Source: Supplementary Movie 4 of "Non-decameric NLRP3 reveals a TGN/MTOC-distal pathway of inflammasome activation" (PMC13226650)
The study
The authors study how the inflammasome sensor NLRP3 is activated in human THP-1 macrophage-like cells, comparing full-length NLRP3 with a variant lacking exon 3, and asking how NLRP3's assembly state, its position in the cell and the microtubule system relate to activation.

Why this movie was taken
It tests activation when microtubules are disrupted. The cells are PMA-differentiated THP-1 NLRP3 knockouts reconstituted with wild-type NLRP3 fused to mNeonGreen (green). They were LPS-primed, given the microtubule-depolymerising drug nocodazole, and stimulated with nigericin (10 µM), which causes potassium loss, during imaging. Magenta is SiR-tubulin, a live microtubule probe. Three stacked panels show the same field: merge (top), magenta alone (middle), green alone (bottom). Live confocal imaging, 63× objective. The printed clock runs from 00:00 to 01:57, read as hours:minutes because the methods state 2 h recordings; 77 frames, so about 1.5 min apart. The exact moment of nigericin addition relative to 00:00 is not stated. No scale bar is visible.

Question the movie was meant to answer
With microtubules disrupted, does the distribution of NLRP3 change after nigericin, and if so when and where relative to the tubulin signal?

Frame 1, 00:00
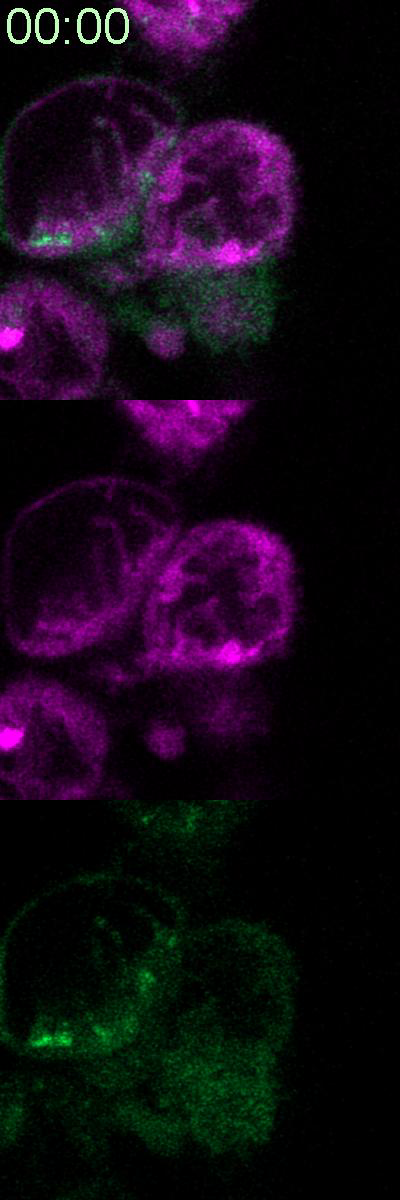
These are macrophage-like cells whose only NLRP3 is the mNeonGreen fusion, so its signal reports where the sensor sits. From other work, LPS priming makes NLRP3 competent, and resting full-length NLRP3 can form inactive, cage-like oligomers on membranes, including the trans-Golgi. Nigericin exchanges K+ for H+, and the resulting potassium loss activates the sensor, which then nucleates ASC and drives caspase-1 activation and pyroptosis. Dynein is proposed to carry NLRP3 along microtubules to the centrosome (MTOC); nocodazole should remove that track, testing whether NLRP3 can still reorganise, and where.

The microtubule network already looks largely dismantled: SiR-tubulin is hazy through the cytoplasm, with no clear radiating array. The compact bright foci in the right-hand and lower-left cells are probably centrosomes with drug-resistant microtubules. The probe favours polymer, so the haze may include unbound dye.

NLRP3 has not gathered into a single dominant speck. It is diffuse in the right-hand, tubulin-rich cell and in the neighbour below it, which is dimmer in tubulin but richer in NLRP3, and there is no matching enrichment at the right-hand cell's tubulin focus. The upper-left cell instead holds several patches in cytoplasm pressed beside a large dark compartment, a nucleus or possibly a vacuole. These may be NLRP3 on Golgi fragments scattered by nocodazole, but no Golgi marker confirms it. Because nigericin timing is unknown, this may not be a true pre-stimulus baseline.

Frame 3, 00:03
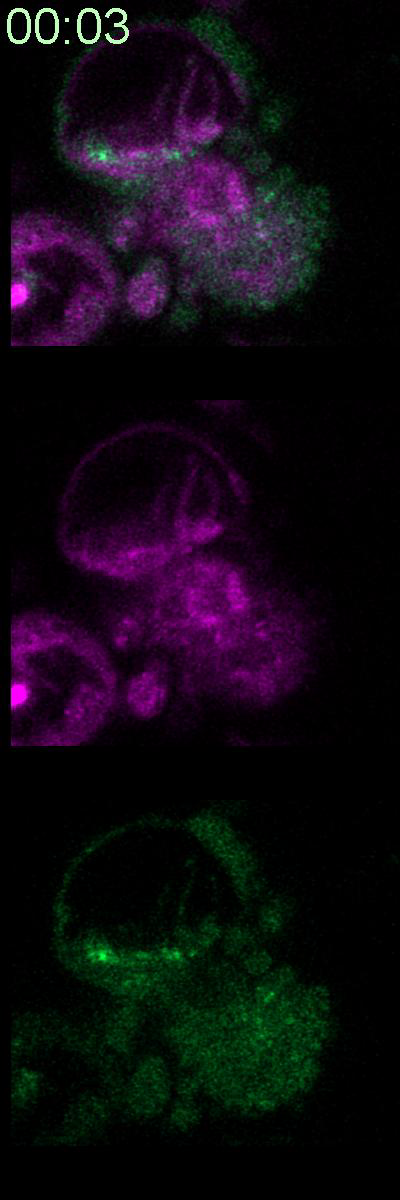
NLRP3 in the upper-left cell still sits in several cytoplasmic clusters, with no sign yet of a lasting single speck. Its patches beside the dark compartment look like two compact foci at 00:01, then one bright spot with a fainter string along the same border at 00:03. That could be small NLRP3-bearing membranes jostling or clustering locally, but the optical section also changes: the lower-left cell's tubulin focus vanishes at 00:01 and returns, so I would not call this assembly.

For the same reason, the sharp NLRP3 punctum near the lower-left cell, seen only at 00:01, cannot be called a speck that formed and dissolved. Nor does loss of the right-hand cell's tubulin focus show centrosome disassembly.

The cell below the right-hand one, dimmer in tubulin but richer in NLRP3, keeps its NLRP3 mostly diffuse. Its lobed edge at 00:03 could reflect ruffles or blebs, but diffuse NLRP3 still fills it, giving no evidence of lysis.

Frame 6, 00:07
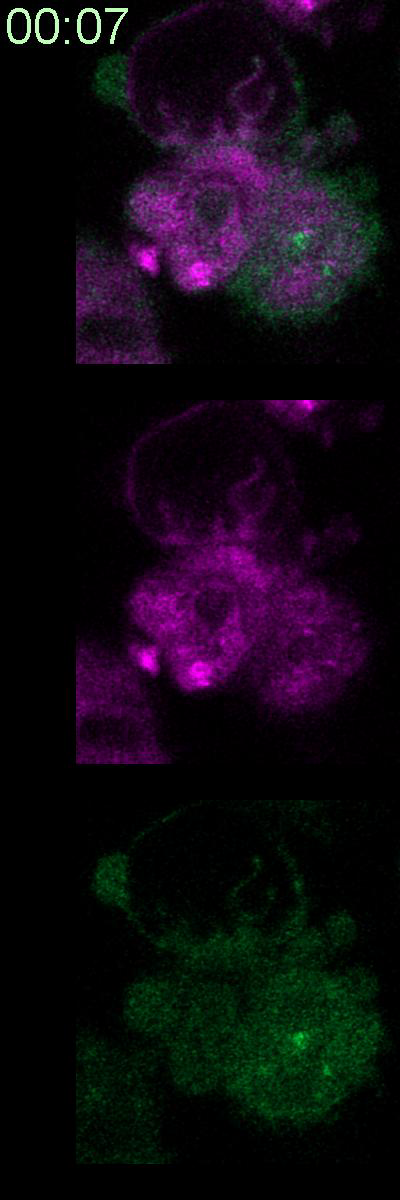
NLRP3 in the lower-right, NLRP3-rich cell now shows local clusters within its diffuse pool: a sharp punctum with a fainter patch at 00:04, a ragged central patch at 00:06, and one brighter focus with smaller neighbours at 00:07. This may be early clustering on scattered membranes, but shifting focus could expose existing patches, and the diffuse signal is not visibly depleted. No matching tubulin focus accompanies the cluster, so it gives no sign of gathering at a centrosome.

The upper-left cell keeps its clusters through 00:06; their absence at 00:07 probably reflects a different optical section rather than disassembly. The curved strand in its dark compartment carries both tubulin and NLRP3, suggesting a cytoplasmic fold rather than a surviving microtubule.

The adjacent tubulin-rich cell looks lobed, with rounded bodies nearby that may be blebs. Its two bright tubulin foci at 00:07 lie in peripheral lobes without NLRP3 enrichment, making my earlier "probably centrosomes" too confident: some could be other tubulin accumulations.

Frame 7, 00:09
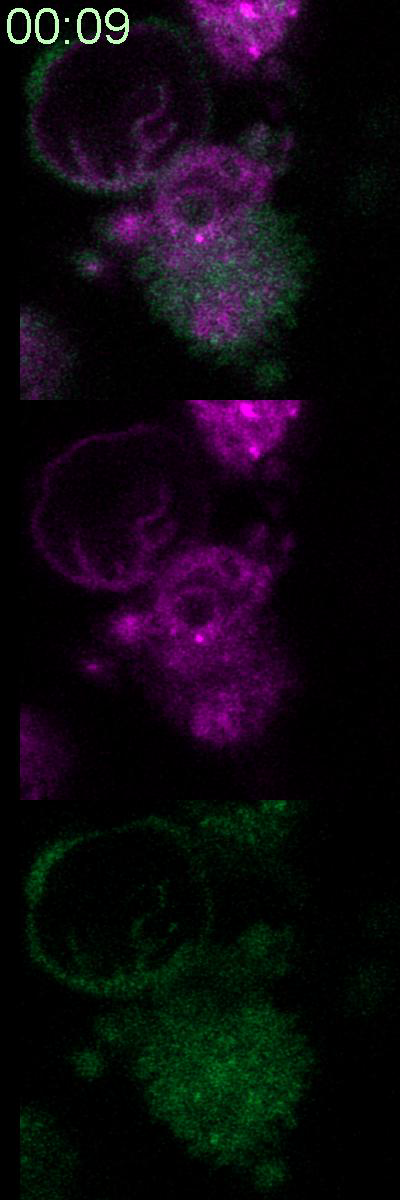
NLRP3 in the lower-right, NLRP3-rich cell is again mostly diffuse and grainy. The 00:07 focus and its smaller neighbours are no longer distinct, leaving only faint puncta. All the cells look resectioned as the view jumps, so this probably means the clusters left the focal plane rather than dissolved, and it weakens my early-clustering reading. The cell's edge is now finely lobed, with a rounded body below it that contains NLRP3 but little tubulin. These may be blebs or ruffles, and the retained diffuse signal argues against lysis.

The tubulin-rich neighbour shows a small, sharp tubulin focus beside its round dark compartment, a better centrosome candidate than the earlier peripheral foci, yet NLRP3 is not enriched there. Another cell has several tubulin foci, so not all can be centrosomes.

The upper-left cell's dark compartment now appears almost fully enclosed by a thin, uneven cytoplasmic rim carrying NLRP3 and tubulin. The curved strands reaching into it carry both signals too, as cytoplasm in the folds of a nucleus would. A large, infolded nucleus filling most of the cell therefore fits at least as well as a vacuole, though only a DNA marker could decide.

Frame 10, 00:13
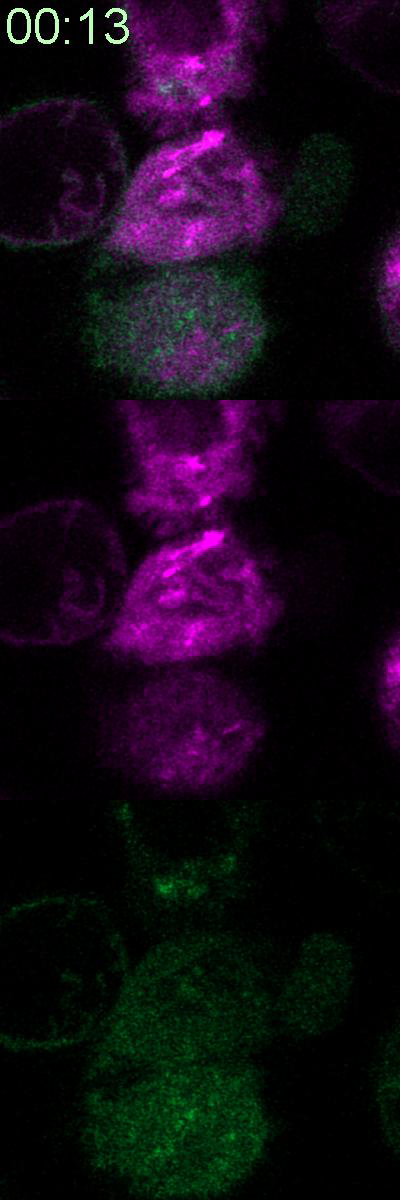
Tubulin in the two central cells is not all dispersed. The tubulin-rich cell shows short, bright rods at 00:12 and a longer bar along its upper edge at 00:13, while its NLRP3-rich neighbour has a small rod of its own. These are probably drug-resistant microtubule bundles, perhaps favoured by the taxane-based SiR-tubulin probe, so my earlier "largely dismantled" is better read as disrupted but incomplete. The optical section also changes, so they may have been exposed rather than newly built.

NLRP3 does not line up along these rods. It stays diffuse and grainy in the NLRP3-rich cell, with small puncta but no dominant speck. In the uppermost cell, NLRP3 patches lie in cytoplasm bordering a dark compartment, probably the nucleus. The brightest sits close to a tubulin focus but offset from it, consistent with NLRP3 on a nearby membrane rather than at a centrosome, though neither identity is confirmed.

The NLRP3-rich cell's edge looks smoother, and its retained signal still argues against lysis.

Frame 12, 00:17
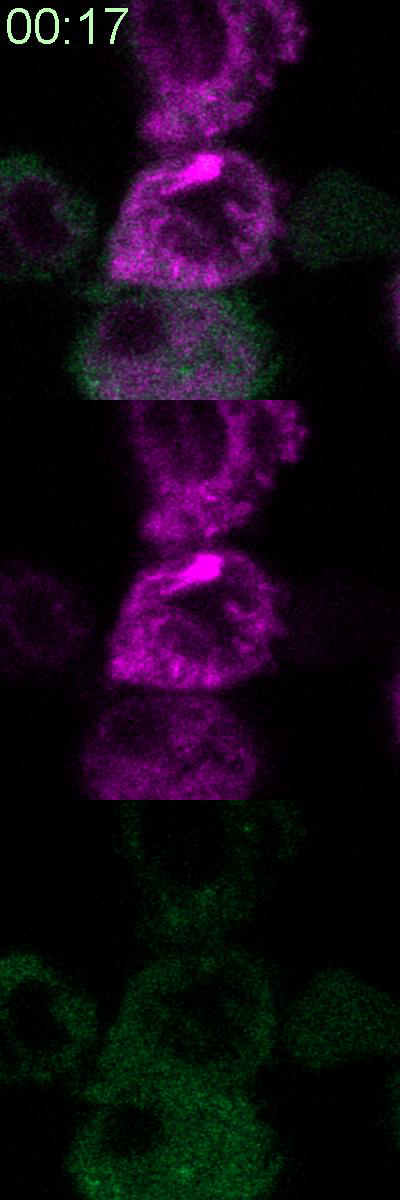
The tubulin-rich cell retains a substantial microtubule structure despite nocodazole. Its upper-edge bar persists through all three time points, and from 00:15 it is a thick, blunt body with strands tapering away along the cell edge. This is probably a drug-resistant, possibly probe-stabilised bundle. Strands converging on one end could mean an organising centre, but no centrosome marker confirms it. The apparent thickening may be growth or a better-centred section. NLRP3 is not enriched there and stays diffuse through the cytoplasm, so surviving polymer alone is not gathering it.

The cell's irregular interior now excludes much of both signals, suggesting a lobed nucleus or vacuoles. Its NLRP3-rich neighbour shows a round excluded compartment, and its small puncta at 00:15 have not become a lasting speck. The left-hand cell's thin-rimmed cavity gives way at 00:17 to thicker NLRP3-bearing cytoplasm around a smaller dark compartment. With several cells' interiors changing together, resectioning is likelier than vacuole collapse, and also probably explains the uppermost cell's fading NLRP3 patches and tubulin foci.

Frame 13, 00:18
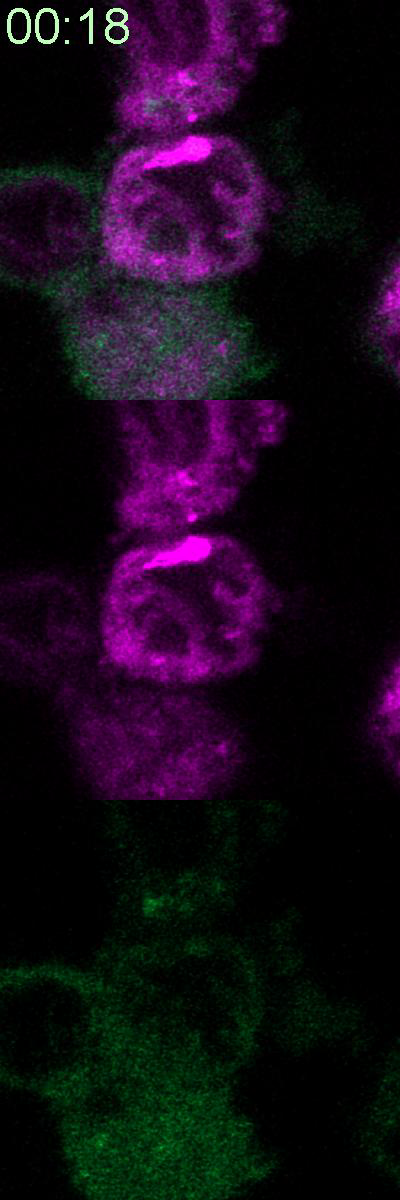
NLRP3 in the uppermost cell is again concentrated in a small patch, within the cytoplasm between its dark compartment and the tubulin-rich cell. Two tubulin foci sharpen in the same region, but the NLRP3 patch sits to one side of both, repeating the offset seen at 00:13. This is probably a membrane-associated cluster near, but not on, a possible centrosome. Its return alongside the foci supports my view that they had left the focal plane, so I would not call it new assembly.

The tubulin-rich cell keeps its resistant bundle, now a single solid wedge. At the wedge's blunt end NLRP3 is modestly brighter than in this cell's cytoplasm, by about 1.4 times, while the tapered part shows no such gain. A small NLRP3 pool may be held where the polymer converges, although leakage of the very bright tubulin signal into the NLRP3 channel is not excluded. The cell's outline is rounder, and cytoplasmic strands divide several dark spaces, favouring vacuoles or a deeply lobed nucleus.

The left-hand cell again shows a large, thin-rimmed cavity, while the NLRP3-rich cell's round compartment has largely gone from view. These opposite changes fit resectioning. NLRP3 remains diffuse in the latter, with no dominant speck.

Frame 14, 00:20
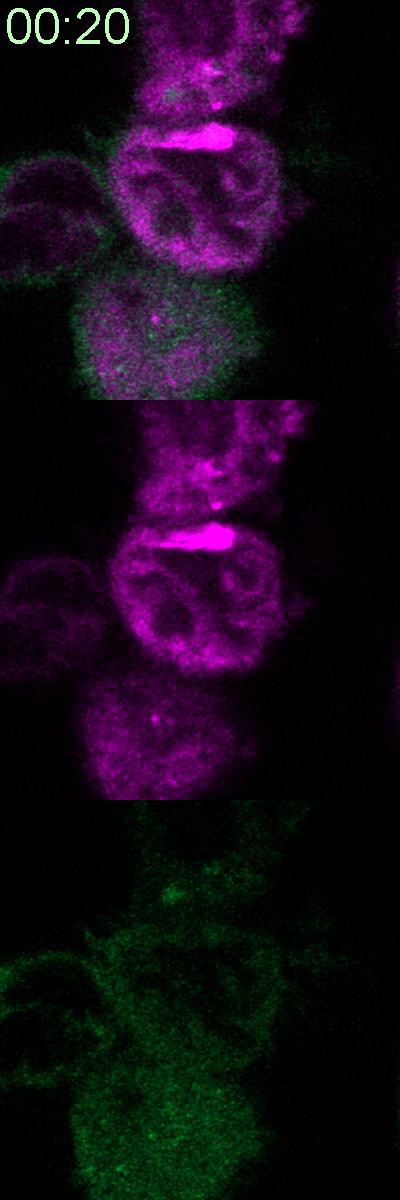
NLRP3 keeps its existing arrangement over this interval, with no new or dominant speck. In the uppermost cell the small NLRP3 patch persists, still to one side of the two tubulin foci, which keep roughly the same spacing. This continuity suggests a stable local structure, possibly NLRP3 on a Golgi-derived or other membrane, not a cluster being drawn into a centrosome.

The tubulin-rich cell's resistant body splits into fine strands at its tapered end, strengthening the case for bundled polymer over a formless tubulin aggregate. The faint NLRP3 gain at its blunt end persists at about a third above this cell's cytoplasm, without growing into a speck. The bundle's changed tilt could reflect slight cell rotation or a different section.

In the NLRP3-rich cell, a sharp tubulin punctum appears near the middle, possibly a centrosome, without clear NLRP3 enrichment; the sensor stays diffuse and grainy. A small excluded compartment near the tubulin-rich neighbour is visible at both times, so I overstated its loss at 00:18. The left-hand cell's cavity is now crossed by an NLRP3-bearing cytoplasmic strand, probably another fold brought into the section.

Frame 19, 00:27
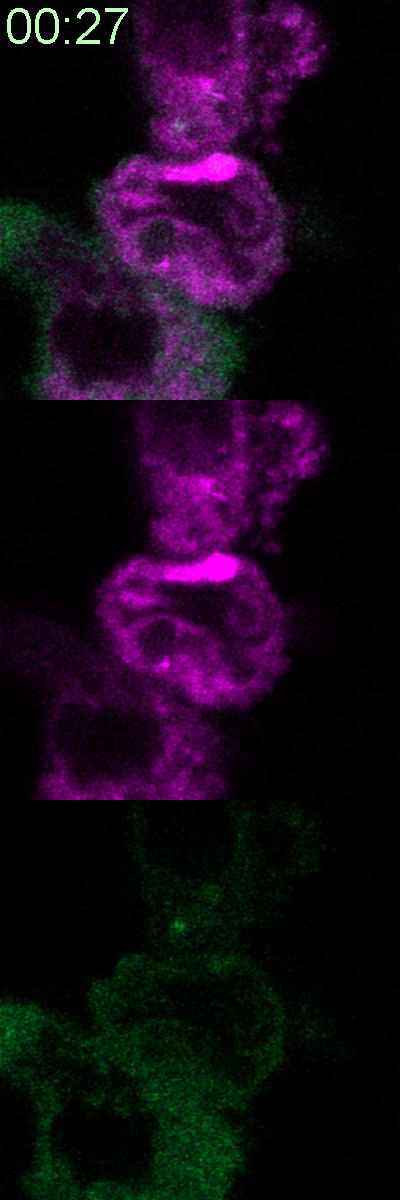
NLRP3 in the uppermost cell stays gathered in one small cluster, which looks more compact by 00:26–00:27. Because it persists at every time point while neighbouring structures shift, it is a real, stable assembly, though its tightening could be focus. The cluster still lies beside, not on, the tubulin there. The lower tubulin focus fades after 00:23, while the upper one resolves into short rods, perhaps resistant microtubules. NLRP3 is therefore holding together locally without visibly travelling along polymer, and its size does not yet suggest a mature inflammasome speck.

The NLRP3-rich cell shows a bright NLRP3 punctum near its lower edge at 00:21 and 00:23, then none; it may have left the section or the field. A large compartment excluding both signals now occupies this cell, probably its nucleus brought into focus, though a vacuole is possible. Its surrounding cytoplasm retains diffuse NLRP3, arguing against lysis.

The tubulin-rich cell keeps its resistant bundle, and NLRP3 at its blunt end reaches about 1.6–1.8 times this cell's cytoplasm at most time points. The pairing has now held for several frames, so some NLRP3 may be retained there, perhaps at an organising centre, but it is much weaker than a speck and crosstalk from the bright tubulin could contribute. Tubulin-bearing lobes beside the uppermost cell now look separated from it, possibly blebs or a neighbouring cell.

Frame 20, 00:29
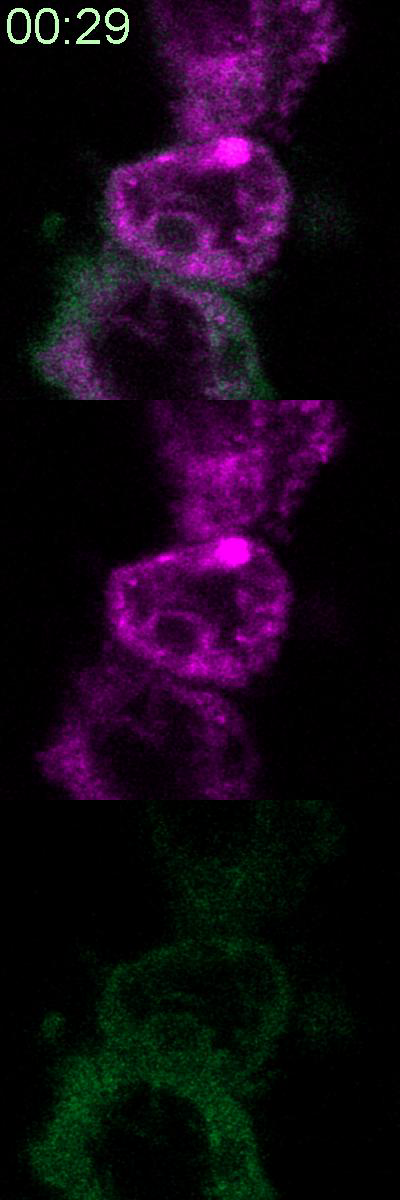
NLRP3 still shows no new speck, and the uppermost cell's cluster, visible at 00:27, has dropped out of view. The nearby tubulin rods blur at the same time and every cell's interior is recut, so the cluster has probably left the optical section rather than dispersed. Its unbroken visibility, which I used as evidence of a stable assembly, ends here.

The tubulin-rich cell's resistant bundle now appears as a compact, blunt body with only thin, broken segments along the edge. A bundle tilting through the section explains this better than sudden depolymerisation, since the thick end stays intensely labelled. That end still carries about 1.6 times the NLRP3 signal of this cell's cytoplasm, so the modest pairing follows the blunt body through the change of section.

In the NLRP3-rich cell, cytoplasm holding diffuse NLRP3 surrounds a larger dark compartment crossed by fine tubulin-bearing strands. Strands inside favour a vacuole or a folded nucleus over a simple round one. The NLRP3-bearing cytoplasm to its left is no longer seen except for a small rounded body, possibly a bleb or a protrusion cut in cross-section. The retained signal still argues against lysis.

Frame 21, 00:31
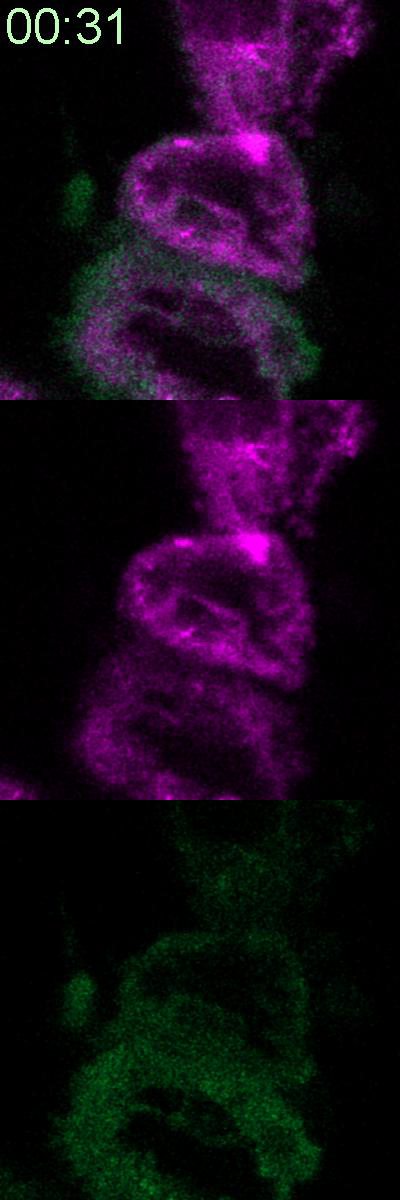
NLRP3 remains mostly dispersed in the cytoplasm, with no new speck. In the uppermost cell a dim NLRP3 patch reappears among the short, bright tubulin structures, at about two and a half times its surroundings, weaker than the cluster of 00:27. This fits a cluster sliding back toward the optical section, although a smaller remnant or a different membrane patch would look the same.

The rounded body beside the NLRP3-rich cell is now larger and elongated, with a faint thread rising from it. It carries NLRP3 at roughly the level of the nearby cytoplasm but almost no tubulin, so it is more likely a bleb or a protrusion without microtubules than an inflammasome speck.

In the NLRP3-rich cell, a strand carrying NLRP3 now divides the dark compartment, favouring vacuoles or a deeply folded nucleus. The tubulin-rich cell's round inner compartment has become angular, probably through resectioning. Its resistant bundle is again wedge-shaped, and a short rod persists along the same edge; NLRP3 at the wedge is now only slightly above the cytoplasm.

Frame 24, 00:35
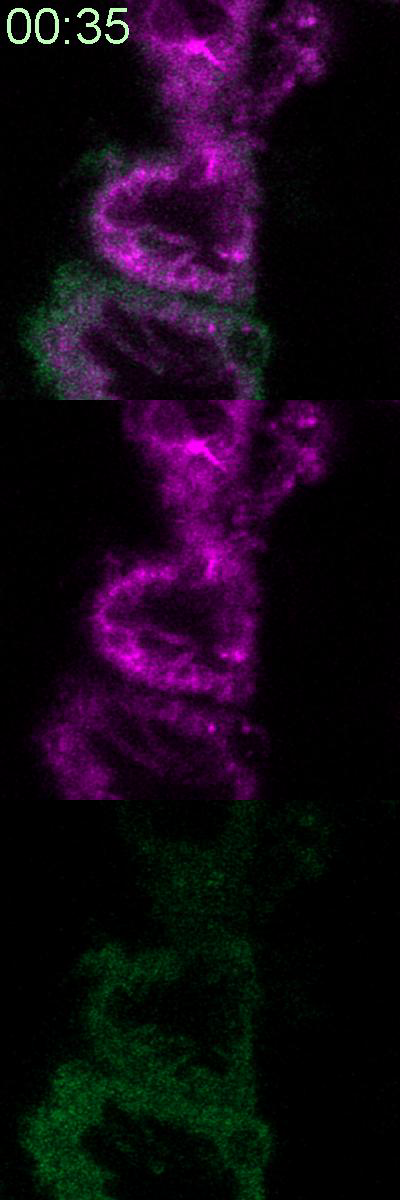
NLRP3 stays dispersed in most cytoplasm, with small, short-lived concentrations. In the uppermost cell the dim patch is clearest at 00:32, still visible at 00:34 and lost in the grain by 00:35. The short tubulin structures there resolve by 00:34–00:35 into a bright forked body with strands meeting beside a round dark compartment, probably the nucleus. That makes it a better centrosome candidate than most earlier foci, yet NLRP3 is only faint and even there.

The tubulin-rich cell's resistant bundle narrows from a broad wedge at 00:32 to a short, weaker rod at 00:35. This could be nocodazole eroding it, but the neighbour's tubulin sharpens as the bundle fades, so a shifted section is at least as likely.

The NLRP3-rich cell shows a sharp tubulin punctum near a small NLRP3-rimmed compartment that may be a vacuole. NLRP3 is not concentrated on it at 00:32, but at 00:34 a spot about twice as bright as the surrounding cytoplasm coincides with it, then the match is gone at 00:35. If this punctum is a centrosome, NLRP3 touches it at least briefly; one frame cannot show recruitment. The rounded body beside the cell is gone by 00:34. A ragged, NLRP3-bearing, tubulin-poor fringe, perhaps a ruffle, borders the tubulin-rich cell at 00:35.

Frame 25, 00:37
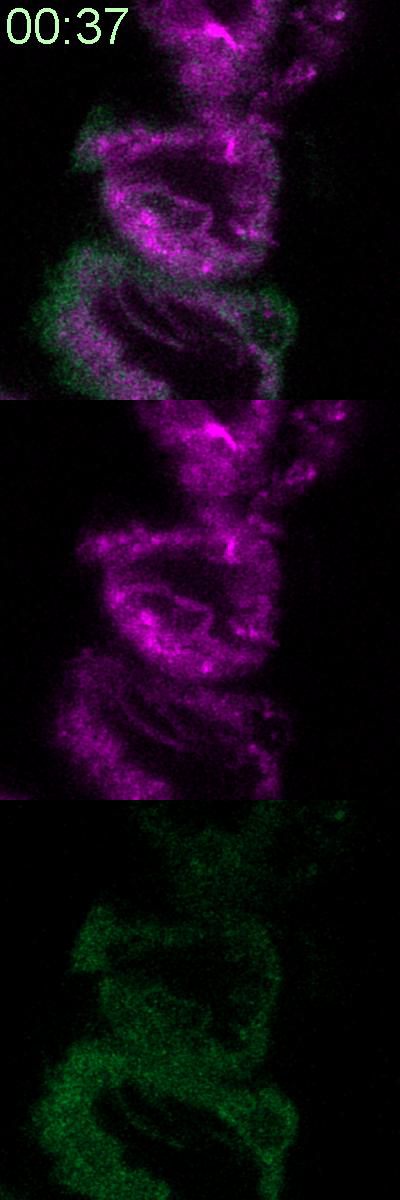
NLRP3 stays dispersed, with no speck and no return of the uppermost cell's cluster, so there is still no sign of activation-linked gathering. That cell's forked tubulin body now looks like a blunt wedge and remains without NLRP3 enrichment.

The tubulin-rich cell's short upper rod persists as a compact, bright bar. Nocodazole is therefore not steadily eroding it over this interval, which favours a shifted section for its earlier weakening. A thin tubulin-bearing border now outlines a pocket projecting into the dark interior. Weak NLRP3 signal within much of that pocket suggests infolded cytoplasm indenting a nucleus or vacuole, rather than an empty compartment. The ragged fringe at this cell's corner is now a fuller NLRP3-bearing, tubulin-poor lobe, probably a ruffle or bleb.

In the NLRP3-rich cell, near-parallel strands carrying both signals cross the dark compartment, supporting folds over single microtubules. Its sharp tubulin puncta fade, probably through resectioning, while retained diffuse NLRP3 gives no evidence of lysis.

